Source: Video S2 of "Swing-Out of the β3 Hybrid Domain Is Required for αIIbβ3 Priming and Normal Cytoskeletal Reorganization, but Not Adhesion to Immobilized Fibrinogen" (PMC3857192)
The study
The authors express human integrin αIIbβ3, a receptor for fibrinogen, in HEK293 cells. They compare the normal receptor with mutants carrying an engineered disulfide bond meant to restrict movement of the β3 hybrid domain, and test ligand binding, adhesion and cell behaviour on fibrinogen.

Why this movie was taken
It is one of two movies of cells expressing the normal receptor, the reference for two movies of mutant cells. Live cells were added to cover-glass chamber slides pre-coated with 20 µg/ml fibrinogen, at room temperature. Imaging is differential interference contrast (DIC), single panel, greyscale, with no fluorescent marker; 20X objective on a DeltaVision microscope. The paper states one image every 2 min for 1 h, which fits the 31 frames. No clock or scale bar is printed. The first frame is featureless grey; the paper does not explain this.

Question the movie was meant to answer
What do cells with the normal receptor do on a fibrinogen-coated surface over an hour; does their shape or outline change, and if so how and when?

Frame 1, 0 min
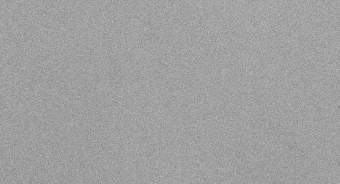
The system is a HEK293 cell meeting a surface coated with fibrinogen, through human integrin αIIbβ3 that the cell has been made to express. From other work, this platelet receptor switches between a bent, low-affinity form and an extended form in which the β3 hybrid domain swings outward, opening the ligand site in the head. Immobilised fibrinogen can engage the receptor even without the agonists platelets need to bind soluble fibrinogen. Bound integrins cluster, recruit talin and kindlin to the β3 tail, and signal through Src-family kinases and Rac to actin, which can push the membrane outward as filopodia and lamellipodia. A suspended cell, rounded by cortical tension, may then flatten and spread. Here the normal receptor sets the reference for mutants whose hybrid domain is tethered; the readout is whether, how and when the cell outline changes.

At this moment the cells' state cannot be read: the frame holds only uniform grain, with no cell edge or the shading DIC gives to thickness gradients. Cells may not yet have settled into the focal plane, or this may be a blank or out-of-focus exposure. It therefore says nothing about adhesion, and the baseline shape must come from the first frame with cells.

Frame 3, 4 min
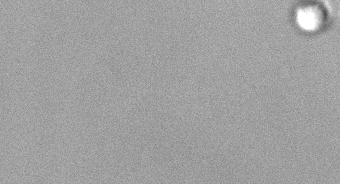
The first cell has reached the fibrinogen surface, or come close to it, still in its suspended shape. It was absent at 2 min and present at 4 min, so it arrived within one imaging interval. Gravity is the likely carrier: a cell this size sinks several micrometres per second, so crossing millimetres of medium takes minutes. This favours the earlier idea that the empty frames preceded settling, though sideways drift is also possible.

The cell is a near-perfect disc with a saturated centre and a dark surround, as expected of a thick sphere that refracts light like a lens and may sit slightly above focus. Cortical actomyosin tension probably keeps it round. No filopodia or thin skirt is resolved, so αIIbβ3 has not yet produced visible spreading; a few first bonds could exist unseen. A bright sliver beside it may be a second cell. This round outline is the provisional baseline, and whether the cell stays put will be the first hint of attachment.

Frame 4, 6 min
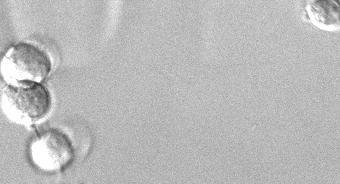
More cells are settling onto the fibrinogen, and they are still in their rounded, suspended form. Three have arrived at the opposite side of the field since 4 min. Two of them press together and partly overlap, so they probably came down as a clump left over from incomplete dissociation. A thin thread joins the second cell to the third. It could be a membrane tether, a filopodium or a leftover division bridge, and DIC cannot tell these apart, so it is not evidence of αIIbβ3 signalling.

Sharp rims and granular cytoplasm put the paired cells near the focal plane, while the third, with its broad dark surround, probably sits higher. The earlier disc no longer holds its place: a cell nearby, nearer the field edge, is either that cell displaced or its neighbour. Firm anchorage is therefore not shown, though a stage shift is possible. Small knobs on this cell's margin may be blebs or first protrusions. No cell has a flat skirt, so spreading has not visibly begun.

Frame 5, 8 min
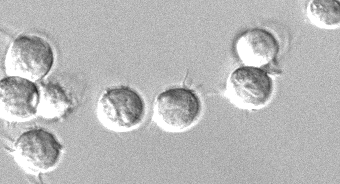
The cells that have landed are putting out their first thin processes, while their bodies remain round. The lone cell below the left-hand cluster was a high, blurred sphere at 6 min; it is now granular and sharp-rimmed, so it has probably sunk to the fibrinogen, and spikes leave its margin in several directions. One of the newly arrived cells in mid-field carries a fine upright process, and the lower cell of a new pair has a faint one on its free side, with a small dark flap where the pair meets. Several of these point into open space, which favours filopodia, probably actin bundles probing the surface, over tethers between cells. αIIbβ3 engagement could drive them, but spikes carried over from suspension are possible.

The cell at the far corner kept its place, a first hint of attachment, whereas the left pair shifted and its thread to the third cell is gone. A smaller, ragged cell beside that pair may be blebbing, damaged or starting to spread. No broad lamella is visible yet.

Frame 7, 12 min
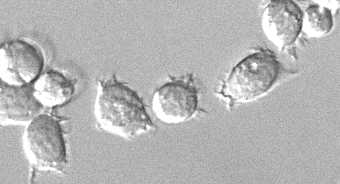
The first cells are now spreading on fibrinogen, switching from spheres to angular, flattened shapes. The left cell of the mid-field pair gained spiky corners by 10 min and a broader, lemon-like outline by 12 min. The lower cell of the right-hand pair elongated, with frilled ends at 10 min and a thin membrane sheet beside a pointed process at 12 min. Its partner moved away, then became teardrop-shaped with a fan of spikes.

Corners suggest local anchorage, with membrane drawn taut between sites. Probably αIIbβ3 clusters hold these points while actin pushes between them against cortical tension, though HEK293 cells' own integrins could contribute.

Onset is uneven: the neighbouring mid-field cell lost its upright process by 10 min, stayed round, then grew new spikes. Its first process was thus a transient probe. In the left cluster, the lower cell looks flatter, while the upper, resting partly on it, remains round. The ragged cell has rounded up, which argues against early spreading there.

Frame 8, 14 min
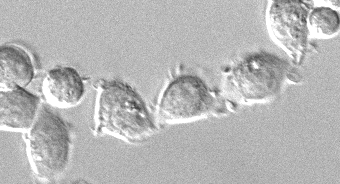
Spreading has moved from scattered spikes to broader attached edges, and more cells have joined. The mid-field cell that was still round and spiky at 12 min now has a domed body on a nearly straight base, drawn out toward both neighbours; it has gone from sphere to anchored shape in one interval. Its left neighbour now has a straight side between two corners, as expected if adhesions hold the corners while cortical tension pulls the membrane taut between them. αIIbβ3 bound to fibrinogen probably provides these anchors.

The lower cell of the right-hand pair has lost its lemon shape and many fine spikes for a wider, diffuse margin with rounded knobs. A lamella filling in between filopodia would fit, but the knobs could be blebs or retracting tips.

In the left cluster, the two lower cells now meet along a straight border, so cell–cell contact also shapes them. The small, formerly ragged cell has shifted away and remains round with one short spike, so it is weakly anchored at most.

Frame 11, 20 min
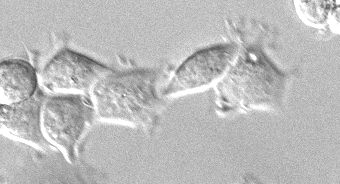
The attached cells are now flattening into broad, polygonal shapes, and late starters are joining in. The small cell that was round at 14 min probed with spikes at 16 min, met its right-hand neighbour by 18 min and is angular by 20 min. I called it weakly anchored at most; that was a delay, not a failure to spread. Its strong edge shading has faded, as expected of a thinner cell. Its neighbour and the cell at the right end of the row have widened into low sheets with ragged, fringed margins, probably Rac-driven actin growth stabilised by new αIIbβ3–fibrinogen bonds.

The domed cell between them became trapezoidal, then lens-shaped, drawn out between contacts with both neighbours, so cell–cell pull may shape it as much as fibrinogen does. The upper-right teardrop drew in its pointed tip to a blunt, rounded front by 20 min, so not every extension holds.

The flattest spreading lies below the left cluster: a granular sheet about two rounded cells wide, without a bright rim, probably the lamella of a cell centred beyond the field. A shift of the whole field brought more of it into view, so it may have spread earlier. The cell resting on the cluster stays round, consistent with spreading needing substrate contact.

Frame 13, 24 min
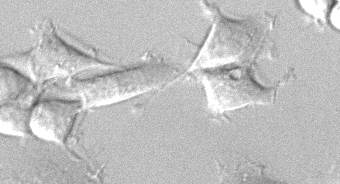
Spreading continues, but contraction now shapes the cells as much as protrusion. At the right end, the lens-shaped cell first became a blunter oval with a thin fringe at 22 min, then by 24 min a broad, four-cornered sheet pulled out to a new anchor on its free side. Its neighbour's outer edge has bowed inward between two corners, leaving faint membrane or retraction fibres beyond it. Such arcs fit myosin II pulling against a few strong adhesions, probably αIIbβ3 clusters linked to actin through talin.

The broad mid-field cell has narrowed into a long slab, joined to the right pair by a thin strand, so its earlier width was not permanent.

The round cell on the left cluster has now lost its disc outline and flattened, so its rounding was another delay; it probably reached fibrinogen between its neighbours. The cell below the row has replaced its short tail with a long, branched process.

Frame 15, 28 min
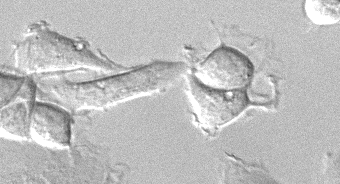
Spreading is reversible: the upper cell of the right-hand pair pulls in its body while its neighbours keep or extend theirs. At 26 min it was still angular, though drawn away from the junction with its partner; by 28 min it is a compact oval with strong edge shading, so probably thicker. A taut thread and faint fibres or thin membrane remain on the fibrinogen it had covered. This fits actomyosin contraction outpulling some adhesions while αIIbβ3-rich remnants still hold, rather than complete detachment. Early mitotic rounding is possible, but the abruptness makes it less likely. The cell at the far corner, apparently the earlier teardrop, has also become a thick, smooth-edged, rounded body.

The pair's lower cell stays angular, and a thin, framed sheet now lies in its formerly concave side. The slab-like cell has broadened its end along the former strand to reach this pair. The upper-left cell has traded its pointed apex for a broad, ruffled margin.

The cell below the row withdrew its branched process by 28 min, another transient extension. The broad, thin sheet beneath it does the opposite: since 26 min its front has advanced by about a third of a rounded cell's diameter, to a rim of fine loops. A second such sheet, with a ruffled edge, reaches in below the right-hand pair, so lamellae keep growing while other cells contract.

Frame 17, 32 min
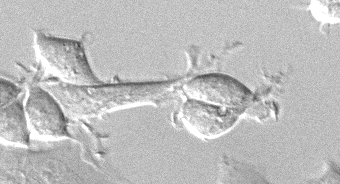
Contraction and protrusion now compete within the same cells, so the spread shapes are constantly rebuilt. The right-hand pair's lower cell, angular at 28 min, lost its corner by 30 min, leaving short fibres on one flank, and now has a smooth, taut arc. Its upper partner did not stay rounded: it was drawn out into a lens, which further weakens mitotic rounding. A thin sheet with a curved rim lay beyond it at 30 min but is now broken into patches, and the framed sheet beside the pair has shrunk. Probably actin keeps pushing out lamellae that collapse where too few αIIbβ3–fibrinogen bonds resist myosin II.

The upper-left cell has exchanged its ruffled margin and long tail for a compact, four-cornered shape with inward-bowed sides, while the slab-like cell has narrowed toward the pair under apparent tension. Meanwhile, the left cluster's outer cell has spread a thin, ridged sheet into free space. The far-corner cell has put out clear spikes. It is probably the former teardrop, rounded since it drew in its front, so this looks like renewed probing rather than a late start.

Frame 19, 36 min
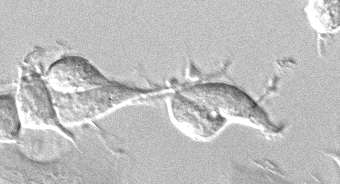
The attached cells are reorganising from broad footprints into elongated, tension-bearing shapes as some anchors fail and others hold. The upper-left cell lost one corner by 34 min and, by 36 min, its other upper corner too, collapsing into a domed teardrop along the slab-like cell. Stepwise release fits myosin II overloading individual adhesions, probably αIIbβ3–fibrinogen clusters, while contact with its neighbour persists. The slab-like cell tapers to a thin cable joining the right-hand pair, so pull between cells may add to this load.

The pair's upper cell has pushed its body into a long, curved point; a forked tip at 34 min became a single frilled end. A branched strand persists on the fibrinogen behind it, and its lower partner regained corners.

The left cluster's outer cell has stretched upward with a thin sheet at its top, while its earlier sheet shrank to fibres. A smooth, round bulge beneath it grew, perhaps a large bleb or a lamella. The far-corner cell lengthened one process but remains round.

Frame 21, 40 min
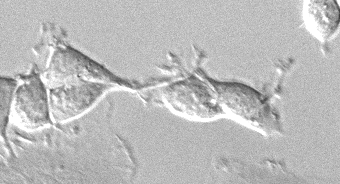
Failed anchorage is now being rebuilt. The upper-left cell, a domed teardrop at 36 min, became angular by 38 min and is now a tall triangle drawn up to a frilled new corner, so its collapse was a pause, not detachment. Probably actin pushed out a sheet there and fresh αIIbβ3–fibrinogen adhesions held its tip, letting myosin II pull the sides straight.

Nearby, the left cluster's outer cell shortened and rounded its base. The smooth bulge beneath it became ridged by 38 min and is gone, leaving short fibres; this favours a weakly held lamella over a bleb.

In the right-hand pair, the lower cell lost its corners and lengthened along the cable. Its partner exchanged its curved point for a blunt, thin-edged end, while the branched strand beside it stays fixed, a durable attachment.

The far-corner cell's body has tapered toward its process, whose tip barely moved, as expected if that tip is anchored.

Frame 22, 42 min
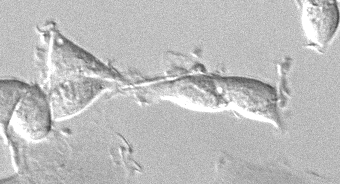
Traction is drawing the row out along its length, while one cell beside it lets go. The right-hand pair has become a smooth spindle: the fan of fibres at their junction has shrunk to a small knob, the notch between them has shallowed, and the far end tapers to a point. This fits myosin II pulling along the cable while side adhesions fail. The branched strand beside that end straightened but kept its outer tip, so it remains partly anchored.

The upper-left cell has raised its frilled corner further, extending its recovery. The slab-like cell below is now wrinkled, with an inward-bowed free edge, as expected of a thin cell under tension. By contrast, the left cluster's outer cell lost its upper corners and rounded into an oval, probably by releasing αIIbβ3–fibrinogen adhesions.

The far-corner cell exchanged its process for a short fringe, which weakens my reading of a stably anchored tip. Below the row, a thin sheet's smooth rim has broken into folds, suggesting ruffling or collapse.

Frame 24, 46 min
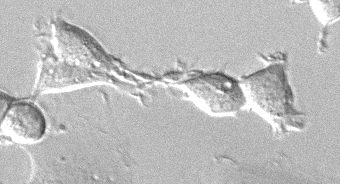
The end cell of the right-hand pair is spreading again, so the spindle at 42 min was only a pause. By 44 min its pointed end had become blunt and spiky, and by 46 min it is a fan whose end bows slightly inward between two frilled corners. The upper corner lies where the branched strand kept its outer tip, so the cell probably reused that attachment, adding actin protrusion and αIIbβ3–fibrinogen bonds around it. As it widened, the notch with its partner deepened into a narrow waist, and the cable on the other side became more stranded.

The left cluster's outer cell goes the other way, from oval to a nearly round disc, probably because cortical tension outpulls its remaining adhesions. The slab-like cell keeps only a fine corner reaching toward that cluster, and its free edge has straightened.

The far-corner cell's process lengthened mainly because its body withdrew while the tip held, which again supports an anchored tip. Below the row, the folded rim of the broad sheet has faded to traces, but its granular body is still spread over the same ground. Its edge has become quieter; the cell has not withdrawn.

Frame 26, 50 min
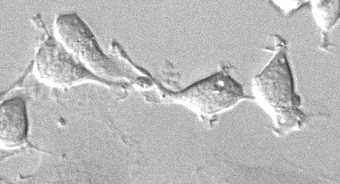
The row is pulling apart at its weak links while its cells anchor independently. The right-hand pair kept its narrow waist through 48 min, but by 50 min the two bodies have separated, joined only by a thin thread. The end cell has rounded its inner side and is strung between a hooked upper anchor and a ragged lower sheet, while its partner, now diamond-shaped, has gained small fringes above and below. Myosin II probably drew both bodies away from a contact weaker than their αIIbβ3–fibrinogen anchors.

The slab-like cell's lower corner thinned to strands by 48 min, then its base rounded up, though a tether still reaches the left cluster. The upper-left cell lost its triangular shape and became a smooth, elongated body.

The left cluster's outer cell shifted away, then exchanged its disc for a straight-sided shape with a pointed process, so its rounding was again temporary. The far-corner cell's process held its tip, which gained a small crossbar, strengthening the case for anchorage there.

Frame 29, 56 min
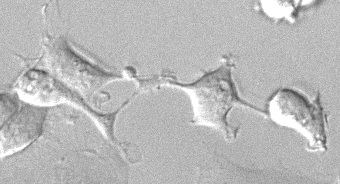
The row is redistributing its grip: anchors release on one side of a cell while others take the load. The end cell lost its hooked upper anchor by 52 min, and its body then rounded up and slid toward a frilled lower foot. This fits myosin II recoil once αIIbβ3–fibrinogen bonds fail at one end. Its thread to its partner survives, and that partner, still held at its upper knob, has become a four-cornered sheet with inward-bowed sides.

The slab-like cell sent a long tail down to a thin sheet as its upper corner withdrew to fibres, and its body then compacted. The upper-left cell shortened, leaving membrane behind, then flattened beside it. A gap between them, present by 52 min, widened into a smooth-rimmed opening, as expected of edges under tension.

The left cluster's outer cell has spread broadly again. The far-corner cell's process shortened to a small knob by 52 min, so the anchorage I inferred there was temporary. By 54 min that cell can no longer be followed: it has drawn toward the field edge, where another thick, bright cell has moved in beside it.

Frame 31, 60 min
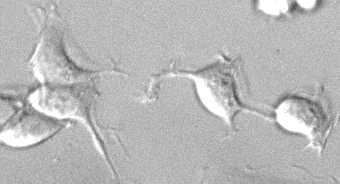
The row finally breaks in two, and each fragment keeps its own grip on fibrinogen. By 58 min the strand enclosing the opening beside the slab-like cell had let go, leaving a single thin cable; by 60 min this cable had parted. Its branched ends stay outstretched rather than recoiling into the bodies, so they are probably held by residual αIIbβ3–fibrinogen bonds.

The upper-left cell has been drawn up toward its frilled tip, and the slab-like cell's tail has lengthened. The right-hand partner lost a lower corner by 58 min and narrowed, while a thin sheet grew by its upper knob. The end cell opened its foot into a straight edge, then a fringed sheet, and its thread survives.

The broad granular sheet below the row is still flat. Two thick, bright bodies sit at the far-corner edge, but neither can be matched securely to the cell followed there earlier. Thus, over the hour, most cells spread from about 10–12 min, then remodelled continually without settling into one shape. This movie alone cannot show how much depends on αIIbβ3.

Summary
Cells expressing normal αIIbβ3 settle on immobilised fibrinogen, attach, and then work against their own adhesions. Probably integrin clusters coupled through talin to actin provide the anchors, actin growth extends the edge, and myosin II pulls it back; none of these molecules is visible here. The field was empty through 2 min, and round cells had arrived by 4–6 min. Thin processes appeared around 8 min, and at 12 min angular, spiky cells lay beside a neighbour that was still round. By 14–24 min most attached cells had become flatter, polygonal or elongated, with late starters joining. The flattest spreading was in broad, granular sheets that reached in below the row from 20–22 min; the left-hand one advanced at 26–28 min and was still flat at 60 min. From about 20–24 min, contraction shaped the cells as much as protrusion: edges bowed inward and corners released. A teardrop-shaped cell rounded up again by 28 min, and another compacted, leaving membrane behind. Cells often respread, as at 40 and 46 min. Linked cells stretched into a row by 42 min; the right-hand pair drew apart by 50 min, joined by a thread, and the row's main cable parted by 60 min. Fibroblasts likewise spread fast for 5–20 min and then slowly (PMC6310885), with contraction marking the late phase (PMC2581916).

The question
Yes, the outline changes. Rounded cells extend spikes at about 8 min, turn angular from 10–12 min and flatten over the next 10–15 min. They then remodel repeatedly, without settling into one shape. The 12, 28, 42 and 60 min frames show this sequence; the blank 0 min frame offers no baseline, so that comes from 4–6 min. The second normal-receptor movie repeats the timing: one cell is round and spiky at 8 min, angular at 10 min and flat by 14 min, although another stays round all hour. In the two movies of the 321/358 mutant no cell takes these polygonal shapes: most stay round or become knobbly, and two low cells with narrow skirts hardly change. That supports a need for hybrid-domain movement. It rests on few cells, several cut off by the field edge, and these movies do not show receptor levels or the part played by HEK293 cells' own integrins; untransfected cells or a blocking antibody would.

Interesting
1. Membrane strands outlast retraction and may be reused. One beside the end cell persisted through 42 min, and the cell respread to that site by 46 min. Residual αIIbβ3–fibrinogen bonds may mark preferred anchors. Persistence is clear; reuse is moderately likely. Test: image tagged β3 and membrane by TIRF and score where respreading starts.

2. Cells pull on one another. Cables and threads joined them while bodies narrowed or separated, and the cable's branched ends stayed outstretched after it parted. Cell–cell tension may therefore help break substrate adhesions. Moderately sure. Test: laser-cut cables, use traction force microscopy, and compare isolated cells.

3. Remodelling may redistribute a footprint rather than shrink it. Two cells of the right-hand pair covered about 1.7 times the area of two rounded cells at 20–22 min, then roughly 1.4–1.7 times from 24 to 60 min, with no steady fall despite many lost anchors. Protrusion may replace what contraction removes. Low to moderate confidence: one pair, with thin fringes hard to outline. Test: measure contact area by interference reflection in many cells, with and without a myosin II inhibitor.

